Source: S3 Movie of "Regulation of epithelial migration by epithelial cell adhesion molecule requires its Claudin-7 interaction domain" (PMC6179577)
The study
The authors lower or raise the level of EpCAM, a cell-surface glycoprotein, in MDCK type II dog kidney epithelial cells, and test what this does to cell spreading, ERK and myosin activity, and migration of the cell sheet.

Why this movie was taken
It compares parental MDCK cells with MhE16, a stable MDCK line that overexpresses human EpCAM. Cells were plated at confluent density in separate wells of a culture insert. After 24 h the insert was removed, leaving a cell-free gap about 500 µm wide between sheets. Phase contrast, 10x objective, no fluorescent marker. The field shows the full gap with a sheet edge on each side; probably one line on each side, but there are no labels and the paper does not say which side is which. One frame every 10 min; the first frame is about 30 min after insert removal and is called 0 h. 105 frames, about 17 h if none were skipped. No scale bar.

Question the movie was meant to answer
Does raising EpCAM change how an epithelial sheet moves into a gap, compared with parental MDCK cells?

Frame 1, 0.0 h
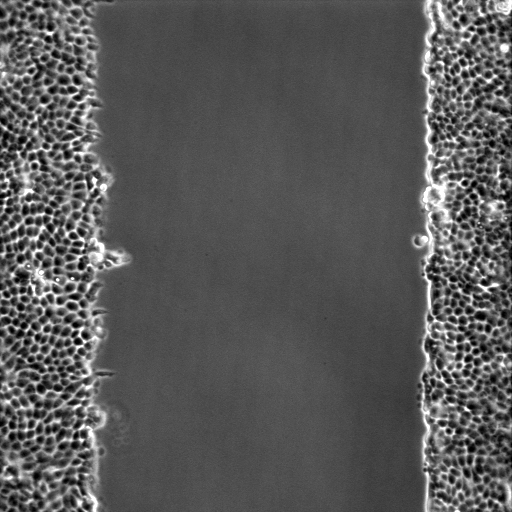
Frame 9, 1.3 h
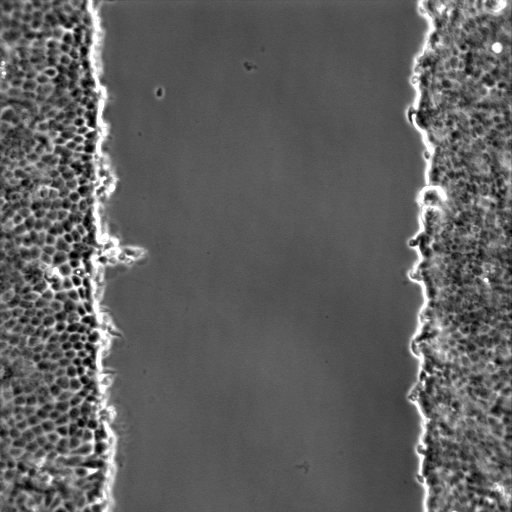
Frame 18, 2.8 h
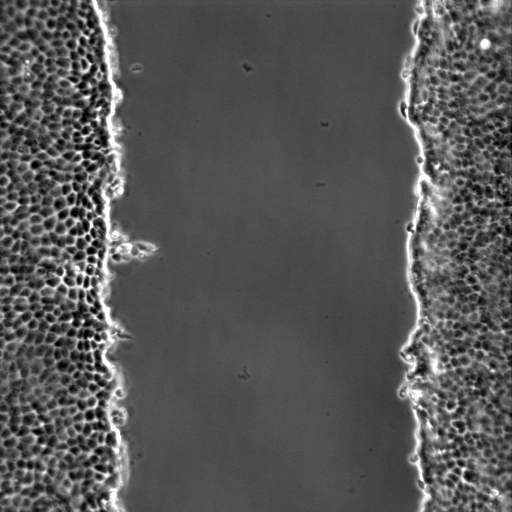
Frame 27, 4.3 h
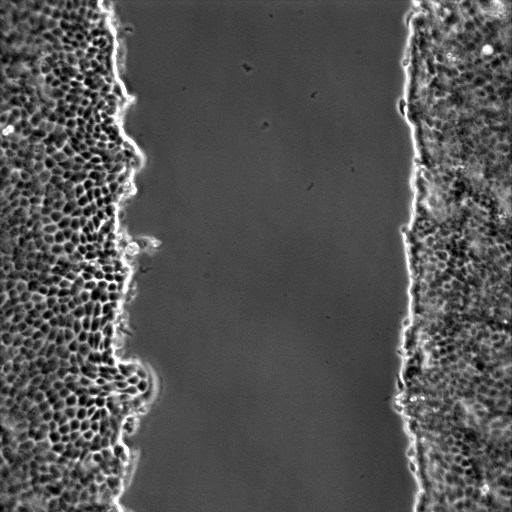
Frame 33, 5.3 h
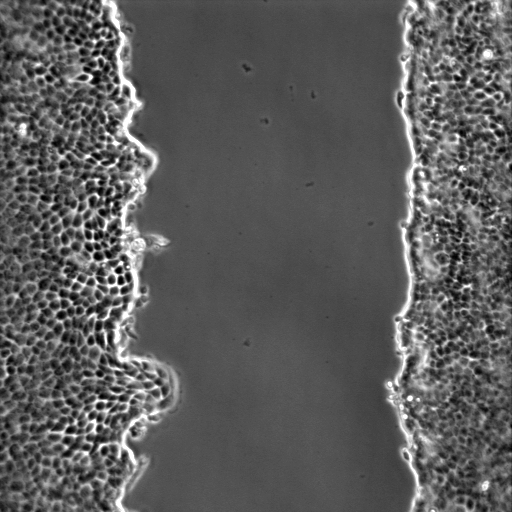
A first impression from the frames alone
Deep followers move in episodes (inflow, near-arrest, inflow) while the border keeps advancing. Seen: cells behind the border outrun it in the first hours. They fall to about 0-5 µm per hour-long interval between roughly 7 and 11 h, then move at least as fast as the border at 12-14 h. The margin advances throughout. Established: MDCK sheets show velocity and stress waves that spread back from a free edge. Inference: the front tissue alternates between being compressed by arriving followers and being stretched by its own border, with a half-cycle of several hours. The background gives no reason for a long arrest followed by a spontaneous restart. Density-dependent fluidity, slow ERK/tension waves or events outside the field are all possible.

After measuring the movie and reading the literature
Rear cells surge, stall, then restart
In one dog-kidney cell sheet closing a gap, cells about 100-250 µm behind the border surge forward, make no net advance for about four hours and then move again while the border keeps advancing; this looks like a slow case of the velocity waves already known in such sheets.

What is not established comes first: there is no stress, ERK or whole-sheet record, so why the cells stop and restart is untested, and the spatial direction of the stop does not repeat between sheets.

What is seen is solid for one sheet. When a confluent sheet is released into a gap, border cells crawl out and rows behind follow. In the left sheet of S3 the followers overrun the border for about four hours, slow, make no net advance from 7 to 11 h, and then advance at 12-14 h at least as fast as the border, which never stops. Speeds in the deep strip are 17.2, 10.0, 0.1, 8.9 and 3.2 µm/h, against a border at 10.9, 11.9, 8.0, 5.7 and 8.1. Debris, imposed shifts, a second time lag and direct viewing exclude drift and tracking loss. The rear of the lobe stalls too. There is one stall and one restart, so "episodes" should not be read as a rhythm.

Across six movies, 4 of 12 sheets show the clean sequence, both sheets of S3 and both of S4; 2 more reverse less cleanly and 6 do not. The first pulse reaches deeper rows later in 4 of 4 dense sheets, beyond bootstrap error in 2 of 4. The stall spreads forward only in S3 left; in the two overexpressing sheets it spreads backward. Strain changes sign in S3 left, the one sheet where it was measured, and cell spacing follows in direction but by far less than the strain predicts. "Compressed, then stretched" is therefore partly supported.

The sheet is parental MDCK (Fig 2C), so raised EpCAM is not the cause. None of 4 sheets with low EpCAM or the Claudin-7-binding mutant stalls, against 6 of 8 others that stall or reverse, but those 4 are also the fastest, and the comparison is post hoc with one field per movie.

The source paper measures area gained, or leader cells, at 6 h and does not mention interior motion. Backward velocity waves in expanding MDCK sheets are established (PMC5990758; PMC4109844). What is left as new is the length and completeness of one stall.

I read this as a probable slow case of known waves (about 65%), with deep crowding as the main rival. A wider field with stress mapping would separate them.

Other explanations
1. Crowding or jamming of deep tissue, then release (20%). For: in S3 left the stall starts deep. Against: that direction fails to repeat (1 of 4), and spacing is not smallest during the stall. Not separable from a wave without stress data.

2. Event outside the field, or large swirls (10%). For: the deep rows are at the field edge; S1 left and S5 right show irregular reversals. Against: S3 left stalls in all four y bands.

3. Dish-wide disturbance (4%). For: S3 right and S4 right correlate at 0.82, and the four dense sheets all correlate at 0.50-0.82; whether S3 and S4 share a run is unknown. Against: facing sheets in S3 stall at different times (7-11 h and about 4-7 h).

4. Drift, focus or tracking loss (under 1%): excluded by checks.

5. EpCAM level: not shown to be the cause. S3 left is parental MDCK. A post hoc lead: 0 of 4 sheets with low EpCAM or the Claudin-7-binding mutant (Esh1, Esh2, Esh, Esh+EIY) stall or reverse, against 6 of 8 of the rest. Those 4 are also the fastest (mean 11-19 µm/h against 3-9), sheets share fields and there is one field per movie, so speed and density explain it equally well.

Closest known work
Nearest, opened: PMC5990758 (Tlili 2018). Same: MDCK released from confinement, cells alternately slow and accelerate, velocity waves run backward from the front, density in antiphase; frequency falls with density. Different: period about 2 h, wave speed about 10 µm/min, amplitude 15-30%, mitomycin, millimetre strips, over 10 periods. Left as new here: a single stall lasting about 4 h and reaching zero net advance. It cites Serra-Picamal 2012 as seeing two periods of a backward wave; that paper was not available to open.

PMC4109844 (Zaritsky 2014; passages opened): backward waves of acceleration and stretching in wounds, including MDCK. No arrest and restart in the passages read.

PMC3435317 (passages opened): distant cells accelerate later; cites Matsubayashi 2011 and Serra-Picamal 2012.

Abstracts only: PMC8548211 and PMC7892579, ERK waves in collective migration.

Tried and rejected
Rejected claims: forward stall as a general pattern (1 of 4, opposed in 2 of 4); a regular oscillation or a 10-11 h period (one repeat, irregular in S4 left); a stall confined to the ragged area. Pulse speeds fitted in a check are dropped: some near bins peaked at the first frame and the S3 right search window began at 2 h.

Rejected methods: drift from the whole gap was contaminated by the lobe (replaced by debris). Automatic tracking of the bright body jumped (replaced by viewing). A batch script printed nothing and was rerun. Texture wavelength is a rough proxy, not a cell count.

